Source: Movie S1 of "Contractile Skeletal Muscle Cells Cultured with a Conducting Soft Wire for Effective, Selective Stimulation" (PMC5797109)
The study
The authors grow mouse C2C12 myoblasts in a collagen/Matrigel gel around a twisted, soft wire of the conducting polymer PEDOT and polyurethane (about 190 µm across), differentiate them into myotubes for seven days, and test the wire as an internal stimulating electrode.

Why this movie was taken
It is part of the basic test of the wire as a stimulator, one of two movies at different pulse frequencies. Bundles were pre-exercised overnight with external carbon electrodes. Here constant current pulses (5 mA, 10 ms, 50 µC) are applied at 1 Hz between the internal wire and an external carbon electrode in the dish. Single panel, transmitted light (apparently phase contrast), no fluorescent marker. The bundle, wire plus surrounding gel and cells, runs across the field; the paper gives its outer diameter as about 500 µm. No clock, scale bar or pulse marker is visible in the two frames seen; frame interval and playback speed are not stated.

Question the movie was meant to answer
How, if at all, do the myotubes around the wire respond to pulses at this frequency?

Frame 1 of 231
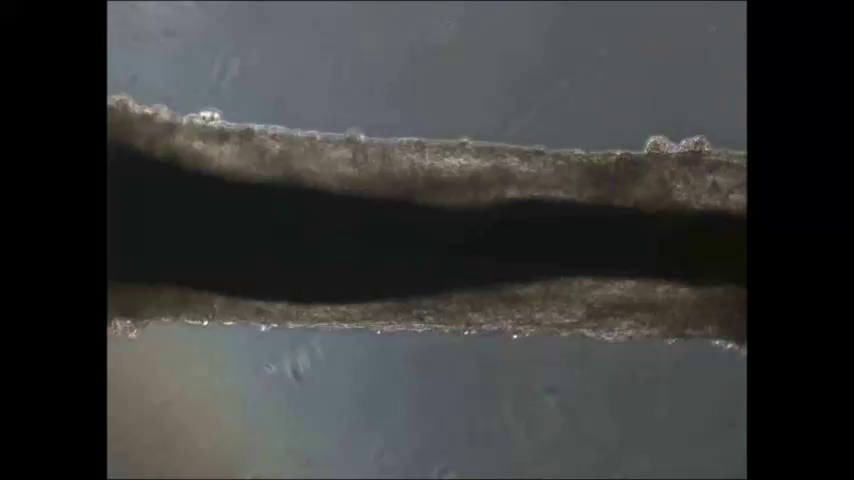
A sleeve of C2C12 muscle cells in collagen/Matrigel surrounds the conducting wire, which is the opaque core here. Over seven days of differentiation, myoblasts fuse into multinucleated myotubes, and the overnight electrical exercise was probably meant to advance sarcomere assembly, as pacing does in other C2C12 cultures. The sleeve has a compact, sharply bounded surface with fine streaks along the wire, consistent with cells having pulled the gel tight and aligned with the axis, though single myotubes and striations cannot be resolved. It is thinner where the twisted wire bulges toward its edge, so cells lie at different distances from the electrode. The rounded clusters on the surface are probably unfused or dying cells.

In working muscle, a current pulse depolarises the membrane and opens sodium channels; the action potential acts through the voltage sensor Cav1.1 to open RyR1, calcium leaves the sarcoplasmic reticulum, and myosin pulls on actin until SERCA pumps the calcium back. One-second spacing normally allows relaxation between pulses, so competent myotubes should give separate twitches rather than a fused contraction.

This single frame cannot show whether the sleeve is resting or mid-twitch; I take it as a provisional reference. Sleeve tissue shifting repeatedly relative to the wire would indicate contraction; the whole bundle moving together would be more ambiguous.

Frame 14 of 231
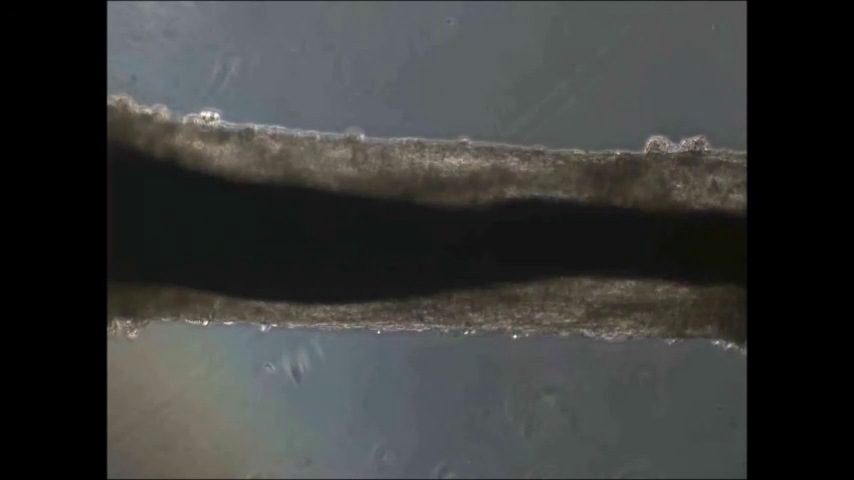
The muscle sleeve gives a small, brief pull early in this interval, then rests. From frame 5 to 9 the sleeve and the wire shift together by roughly 2 µm, taking the bundle's stated 500 µm width as scale, toward the side where the sleeve is thicker over most of its length. At the same time two surface landmarks along that margin draw about 1% closer. By frame 10 most of the shift is gone, and by 13 the tissue is back at its starting shape.

Tissue toward the two ends of the field slides in opposite directions, toward each other. That is what shortening along the bundle's axis would do, and it is hard to get from camera shake or compression flicker alone. A weak twitch is therefore possible: some myotubes firing, releasing calcium and briefly pulling on the gel. The picture is coarse in these first frames and changes only every few frames, so the size and timing are uncertain and a larger peak could have been missed.

One small event cannot separate a paced twitch from a spontaneous one, or muscle force from a movement of the wire. The first frame remains a reasonable resting reference.

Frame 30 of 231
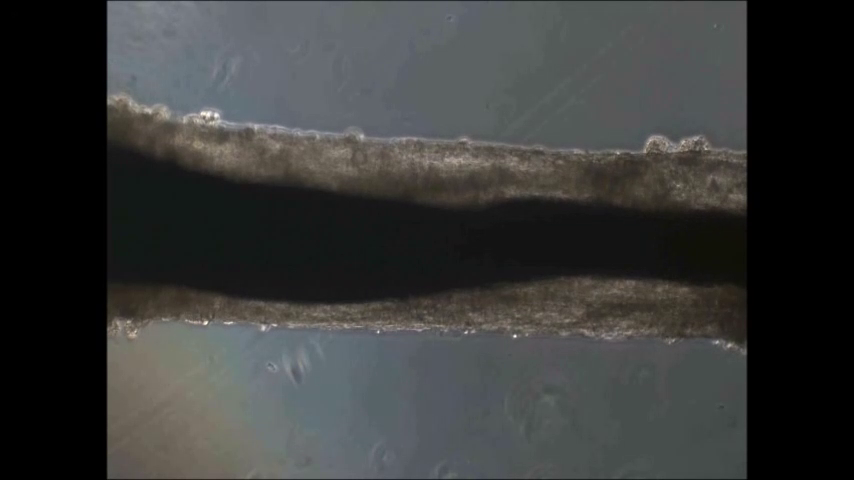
The muscle sleeve twitches late in this interval. It rests through frame 23, appears smeared between resting and displaced positions at 24 and 25, is clearly displaced toward the thicker side from 26 to 29, and is mostly back at 30. The peak shift seen is nearly 4 µm on the bundle's own scale, about twice that of the earlier small pull and of the same pattern.

Tissue toward the two ends of the field again slides together. The gap between two surface landmarks on the thicker margin closes by nearly 2%, and the specks along the thinner margin come together by about 0.6%. Shortening on both margins is what axially aligned myotubes would produce by pulling together, with the soft wire bending slightly toward the stronger side. The smear at 24 and 25 probably means the onset fell within one camera exposure, so the true peak may have been larger than the part recorded.

Two movements do not set a rhythm. They lie about 20 frames apart, less than one second at an assumed 25 to 30 frames per second, so they do not yet match a 1 Hz train, although frame timing at the start of the file is uncertain. Paced and spontaneous firing, and movement of the wire itself, all remain open.

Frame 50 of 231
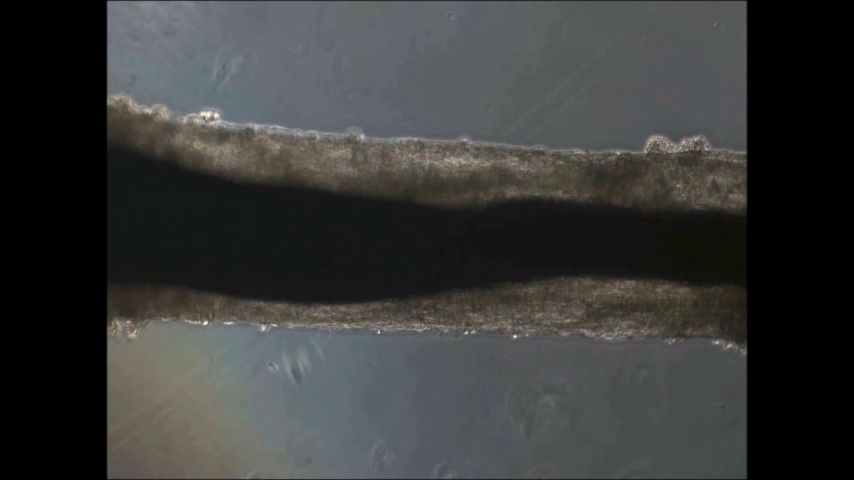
The muscle sleeve finishes relaxing and then rests. At frame 30 roughly a sixth of the last displacement remains; it holds to about frame 33 and fades over the next few frames, after which the streaks, the surface clusters and the tissue beside the wire keep their places to frame 50.

If the movement was a twitch, the quick return followed by a small tail fits myotubes taking up most of their calcium and detaching most cross-bridges at once, with the gel and wire settling last. Nothing of the shortening is carried forward and no second pull follows, so there is no sign of contracture or repeated firing.

Current leaving a roughly cylindrical electrode spreads as it travels outward, so myotubes beside the wire should generally meet the strongest field and reach threshold first. I see no separate local pull at that inner border, though cells lying over or under the opaque wire are hidden and a few weak fibres might not move the gel.

The rest since the last movement is still shorter than one second at an assumed 25 to 30 frames per second, so a 1 Hz train would not yet have been due to act again.

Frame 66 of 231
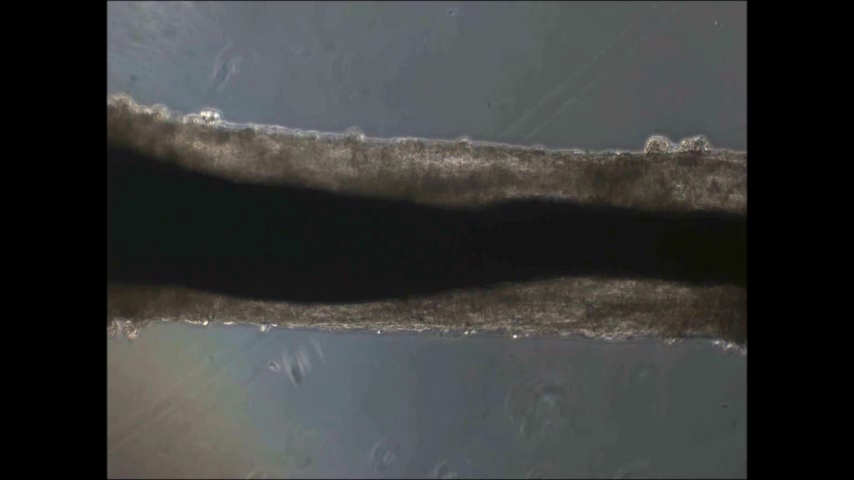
The bundle gives the largest twitch so far early in this interval. At frames 53 and 54 wire, sleeve and attached surface cells shift together toward the side with the thicker sleeve, by roughly 6 to 8 µm over most of the field; most of the shift is gone at 55 and almost all by 59. Debris on the dish stays essentially put, which argues against camera or stage shake. I number the clear twitches from this one.

At an assumed 25 to 30 frames per second the main movement takes under about 0.2 s, fast enough for a single twitch with prompt calcium reuptake and far too fast for slow cell traction. Along the thicker margin a cell cluster and a neighbouring surface bump draw about 3% closer, and specks on the thinner margin close up by about 1%, so the bundle shortens along its axis as well as moving sideways. Because the sleeve is uneven around the wire, synchronous shortening could pull asymmetrically and bend the soft core; that is my guess. A pulse-driven movement of the wire remains possible.

The movement comes about 27 frames after the main displacement of the previous one, close to one second at the assumed rate. That is a first hint of a 1 Hz rhythm. The rest of the interval is still, as expected between pulses.

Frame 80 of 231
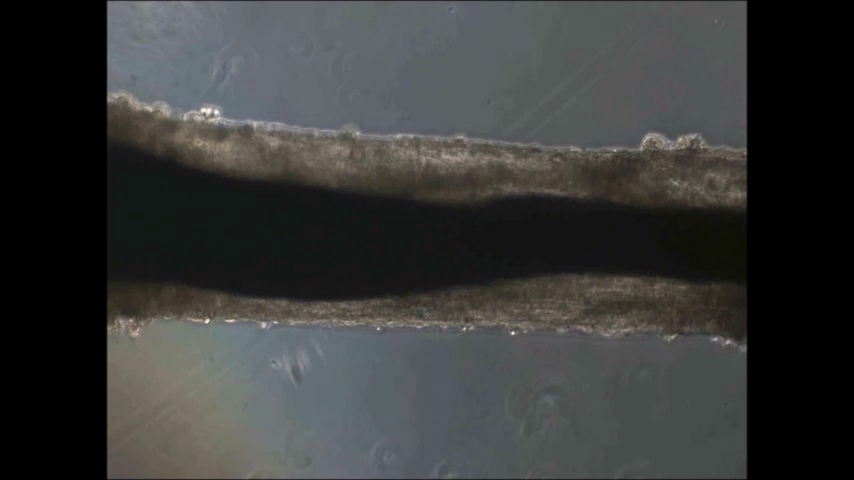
The muscle sleeve twitches again and shortens as it does so. The bundle holds still for most of the interval, then from frame 79 has moved toward the thicker-sleeved side as before, while debris on the dish stays essentially in place. Along that thick margin, one attached cell cluster nearly keeps its lengthwise position as a neighbouring surface bump draws toward it, closing their gap by roughly 3%. The tissue beyond moves along with the bump. On the thinner margin, specks toward the two ends also slide together, by about 1%.

Shortening on both margins, stronger on one, fits myotubes pulling along their axis and bending the soft wire better than a rigid tug, although a roll or a wire that itself shortens could also foreshorten the gap. Relaxation has not been captured yet.

The start of this movement follows the last one by 26 frames, close to one second at an assumed 25 to 30 frames per second, and much the same spacing separated the two before. That agrees with 1 Hz capture, one contraction per pulse, but three such events, a small earlier one off this rhythm, and no pulse marker leave pacing, as opposed to spontaneous twitching, unproven.

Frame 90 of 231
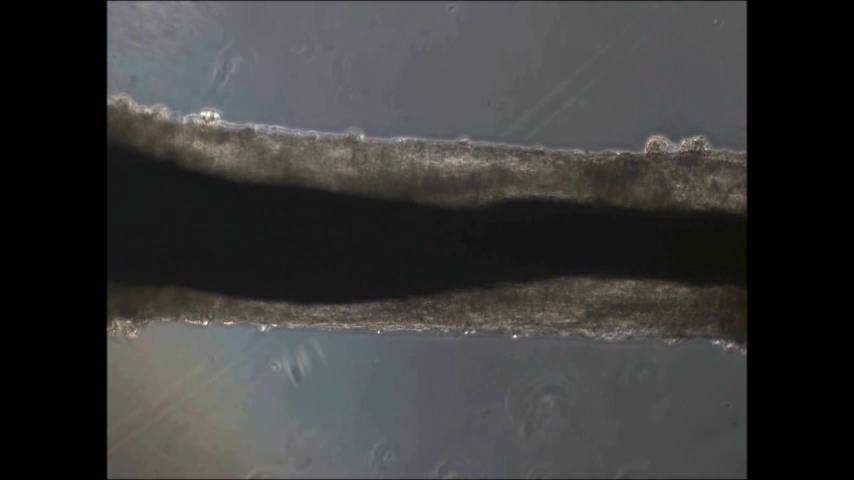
The muscle sleeve relaxes, completing the second twitch. Surface cells and wire move back together: at frame 82 roughly a third of the displacement or less is left, by 85 only a trace, and then the bundle stays still. Along the thicker margin, the gap between the cell cluster and its neighbouring bump reopens by about the same 3% it had closed. Shortening and recovery in the same stretch strengthen the case for contraction over a rigid tug, though elastic bending or roll would also reverse.

The picture changes only every two to four frames, so at an assumed 25 to 30 frames per second the return can be placed only within about 0.1 to 0.2 s. In a twitch, SERCA would clear calcium, cross-bridges would detach, and the stretched gel and bent wire would probably spring the tissue back. The two-step return, fast and then slower, fits that, but a movement of the wire driven by the pulse itself is not excluded.

The quiet that follows shows no fusion into sustained contraction. If pacing is regular, the next twitch should begin near frame 107.

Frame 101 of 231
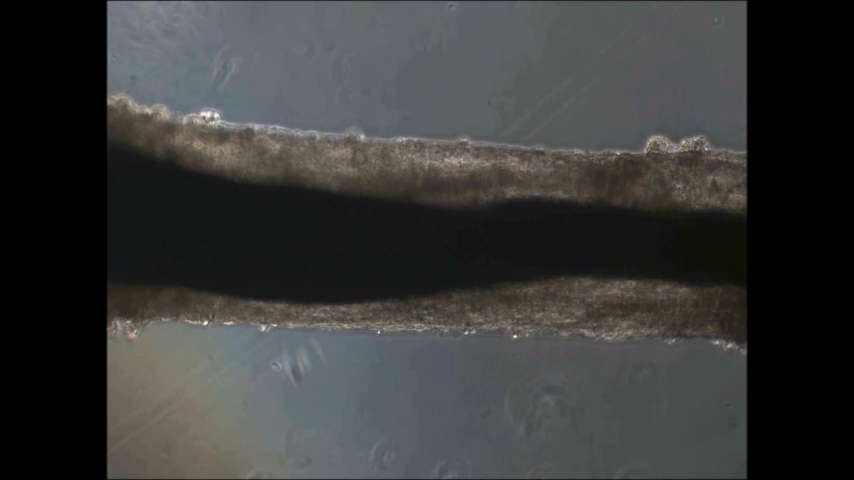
The muscle sleeve rests between twitches. Its outer margin, attached cell clusters and border with the wire hold still throughout, and the gap along the thicker margin that closed and reopened with the last twitch stays at its relaxed length. No residual shortening or slow creep follows the recovery, so the myotubes probably have their calcium back near resting levels, with gel tension and the wire's stiffness holding the shape.

The quiet carries some information about rhythm. Myotubes firing spontaneously and out of step would be likely to produce small local pulls at irregular times, and I see none here, though weak activity deep in the sleeve or behind the opaque wire would be hidden. Rest here fits one response per pulse, but a pulse-driven tug on the wire would leave the same pause. The predicted onset near frame 107 has not yet arrived, so the 1 Hz reading still rests on few events.

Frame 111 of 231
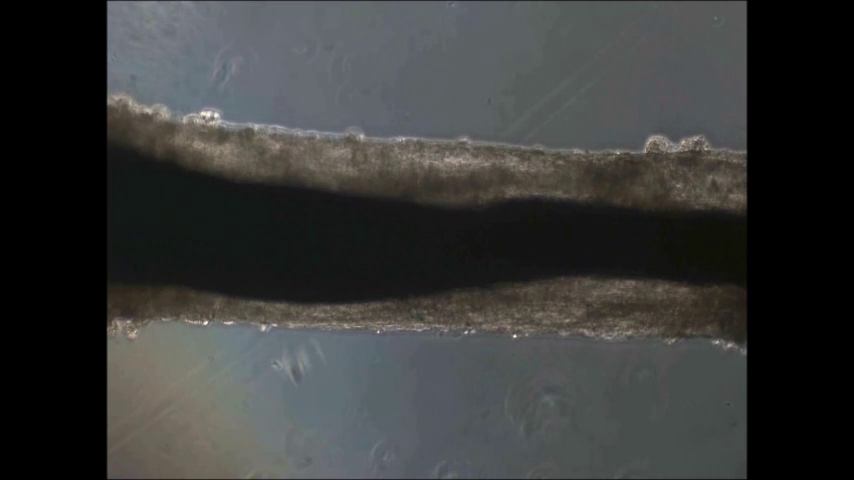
The muscle sleeve contracts a third time, close to when a steady rhythm predicted. Sleeve, wire and surface cells start shifting toward the thicker side at frame 106, which looks smeared, are clearly displaced at 108 and 109, and have returned by about nine tenths at 110 and 111, while debris on the dish stays essentially still. Along the thicker margin, the surface bump draws about 2% closer to its neighbouring cluster and then returns.

Movements roughly 27 frames apart, near one second at an assumed 25 to 30 frames per second, make uncoordinated spontaneous twitching unlikely and fit one response per pulse. Many myotubes probably fire together, each releasing and then reclaiming its calcium before the next pulse. A pulse-driven tug would share this rhythm, so the local shortening remains the main evidence for muscle force.

The displacement recorded is little more than half that of the second twitch. Weaker recruitment is possible. More likely the camera missed the peak: the smear at 106 suggests that the onset fell within an exposure, so the next picture would have caught the tissue already relaxing. The twitch at frames 24 to 29 began with the same smear and also looked small. I therefore do not read this as fatigue, and the nearly full return gives no hint of summation.

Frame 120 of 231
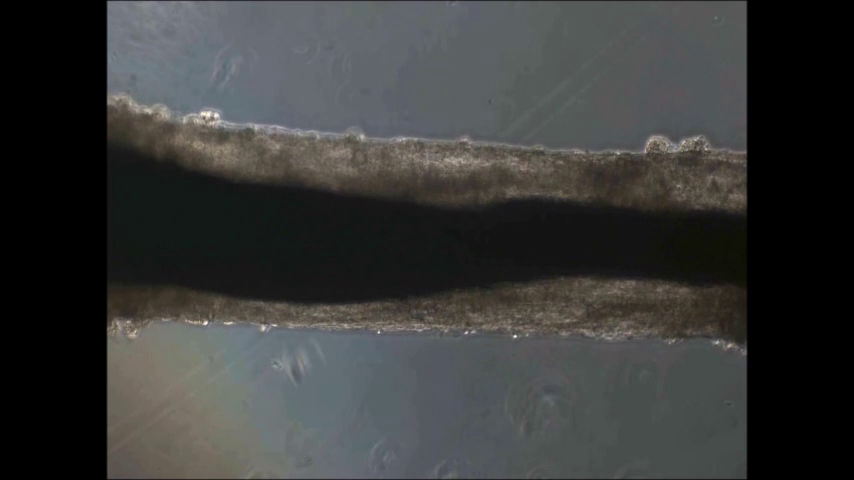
The muscle sleeve finishes relaxing and rests after its third twitch. About a tenth of the displacement is left at frame 111 and fades by about 116; attached clusters, the outer margin and the wire border then keep their positions to frame 120, and the neighbouring clusters on the thicker margin return to their relaxed spacing.

I see no second, smaller pull following the twitch. Myotubes that fired repeatedly after one pulse, or that leaked calcium after it, might have given an after-contraction or lasting tension, so each pulse probably evokes a single brief release that SERCA clears, the short tail being the last cross-bridges detaching or the gel settling. The bundle also settles without visible rebound, perhaps because the wet gel damps the wire's spring-back.

The pause covers only about a third of the roughly 27-frame cycle, about 0.3 s at the assumed frame rate, so it adds little evidence for pacing by itself and does not separate muscle twitch from a pulse-driven tug. A steady rhythm predicts the next movement around frames 131 to 133.

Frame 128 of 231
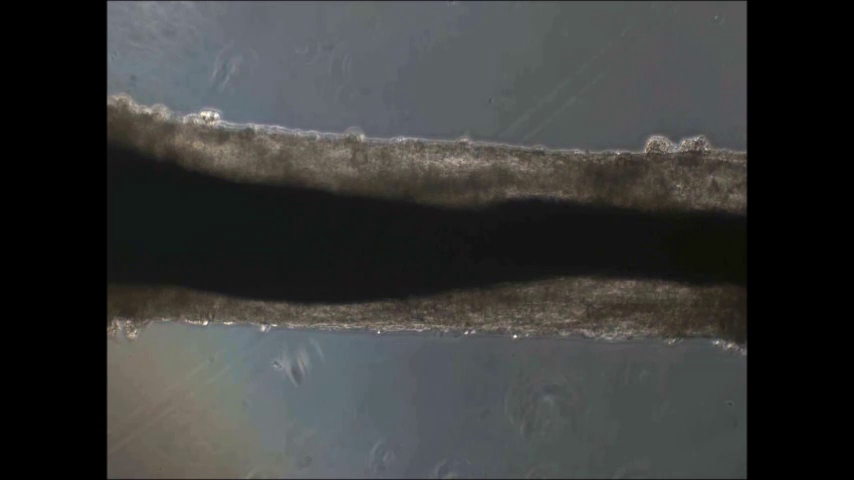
The muscle sleeve stays at rest, now well into the pause after its third twitch. Its outer margin, surface clusters and border with the wire hold their places from frame 120 to 128, and the two clusters on the thicker margin keep their relaxed spacing.

The bundle was nearly back at rest by frame 111 and fully by about 116, so it has been still for at least 12 frames, close to half of the roughly 27-frame cycle. Skeletal muscle membranes normally recover excitability within milliseconds, so the myotubes could probably have fired again long before now. That they show no visible pull suggests they are waiting for a trigger rather than being held back by slow recovery, which favours pacing over spontaneous firing. Weak activity behind the opaque wire would still be hidden, and a pulse-driven tug would leave the same pause. The movement predicted for frames 131 to 133 is not yet due.

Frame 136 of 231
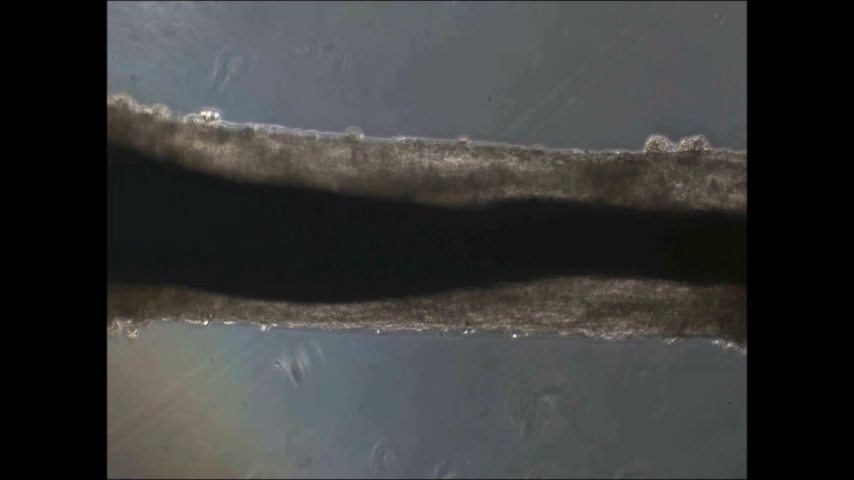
The muscle sleeve twitches a fourth time, close to where a steady rhythm predicted. It is at rest through frame 133, displaced toward the thicker side with the wire at 134 and 135, and about four fifths recovered at 136. Evenly spaced movements strengthen the case for one response per pulse, with many myotubes probably firing together and reclaiming their calcium.

The cell cluster and neighbouring bump on the thicker margin close by about 3% again, and about a fifth of that shortening remains at 136. On the thinner margin, specks near the middle barely move lengthwise, but those toward the two ends slide toward each other, closing by about 1%. The bundle is therefore not simply being dragged along its axis: both sides shorten, the thicker one more. Myotubes pulling harder on that side and bending the soft wire would fit.

The displacement is full size again, so the smaller third twitch did not begin a decline. The picture changes only every two to four frames, so the return is too coarsely sampled to say how much elastic recoil adds to calcium uptake. The third displacement lasted through several successive pictures, longer than a 10 ms pulse at the assumed rate, which argues against direct electrical pull, though slow wire actuation remains possible.

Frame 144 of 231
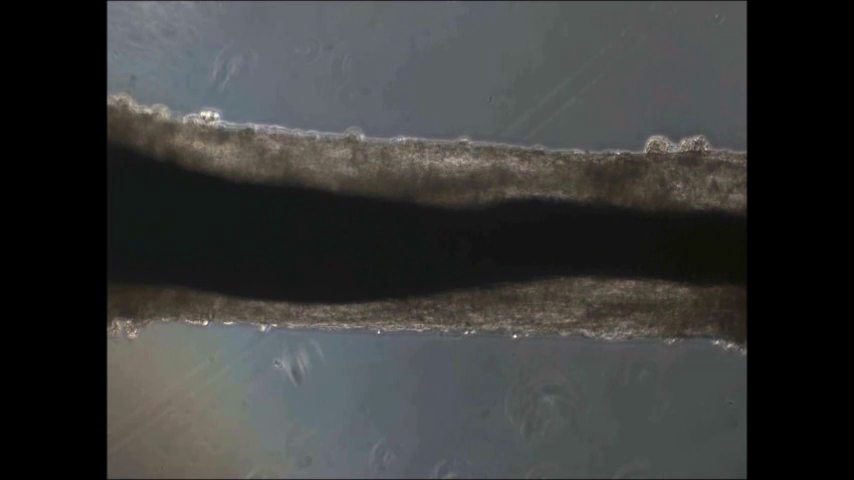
The muscle sleeve finishes relaxing and then rests. The remaining shortening on the thicker margin, about half a percent, persists until frame 139 and is nearly gone at 140. From there to 144 the attached clusters, the outer margin and the wire border hold still, with no rebound or second pull.

After four twitches the tissue still settles at essentially the same length and position against the wire. Calcium left over from one twitch to the next, or cross-bridges staying attached, would tend to leave the sleeve progressively shorter, so the myotubes probably clear each release fully, while gel and wire elasticity restore the shape. The unchanged resting position also gives no sign that the sleeve is slipping or tearing away from the wire at this pace.

A reversible movement of the wire itself would also return to the same place, so this pause does not separate the two. A steady rhythm puts the next twitch around frames 158 to 162.

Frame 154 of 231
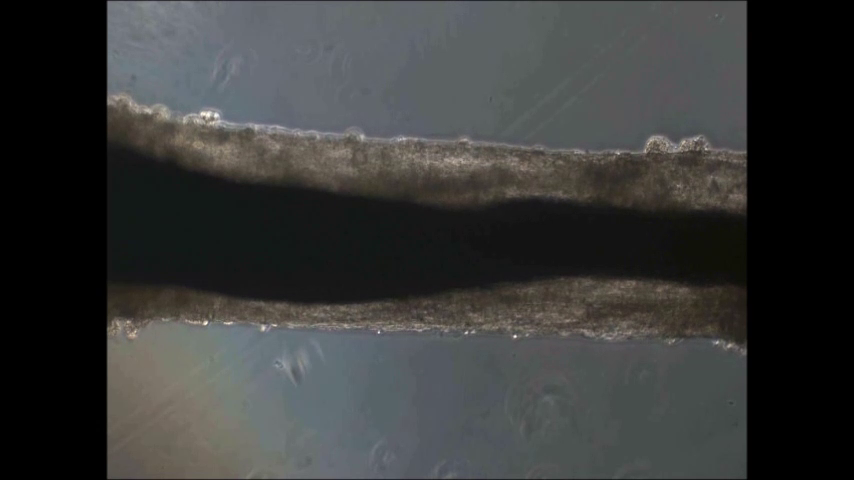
The muscle sleeve stays at rest through the late part of its pause after the fourth twitch. From frame 144 to 154 the attached cell clusters, the streaks and both outer margins hold their places, and the spacing along the thicker margin stays relaxed. The myotubes have probably returned to low calcium and are excitable again, with no visible spontaneous firing before the next pulse.

The wire's outline is steady too, which bears on the remaining alternative. PEDOT can swell or shrink as ions move in and out with charge, and in a wire this thick that would usually be expected to recover slowly. I see no creeping change in the wire's width or bend, so slow wire actuation becomes somewhat less likely as the cause of the quick twitches, though changes too small to see here remain possible.

The twitch predicted for frames 158 to 162 is not yet due.

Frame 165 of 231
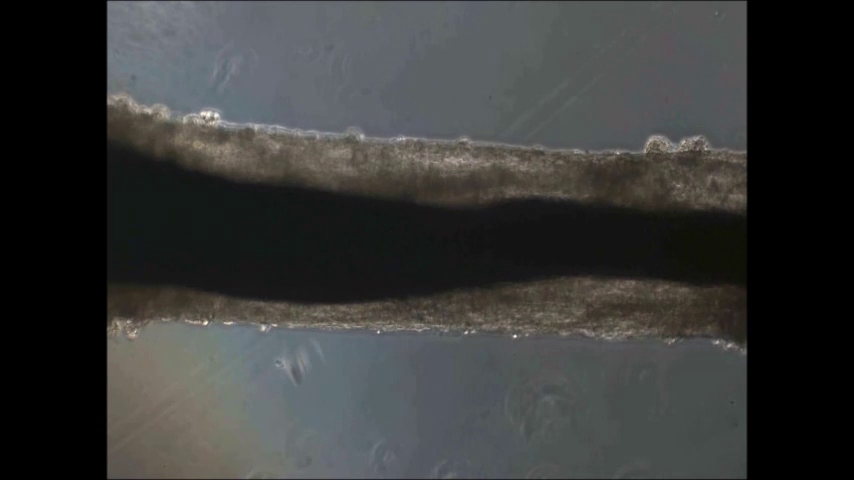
The muscle sleeve twitches a fifth time, within the predicted window. It is at rest at frame 158, displaced toward the thicker side from 160 to 162, about two thirds recovered at 163 and essentially back at rest by 165. Movements spaced about 27 frames apart make one response per pulse the most likely reading, with many myotubes probably firing nearly together and clearing their calcium each time.

Along the thicker margin, the bump again draws toward its neighbouring cluster by nearly 3%. The paired clusters farther along slide the same way by nearly the same distance as the bump, so little further shortening lies between them; they seem to be carried along. Specks on the thinner margin also close up, by a little over 1% between the part near one end and the middle. Shortening is therefore present on both sides of the wire, but along the thick side it is concentrated in one stretch, perhaps where the myotubes are stronger or the gel is softer.

A wire that simply bent about its own centre should lengthen one margin as it shortens the other. Shortening on both fits myotubes pulling around the wire, so muscle force becomes more likely, though a wire that itself contracts is not excluded.

The full-sized response and full recovery show no sign of fatigue or summation. The next twitch should come around frames 185 to 189.

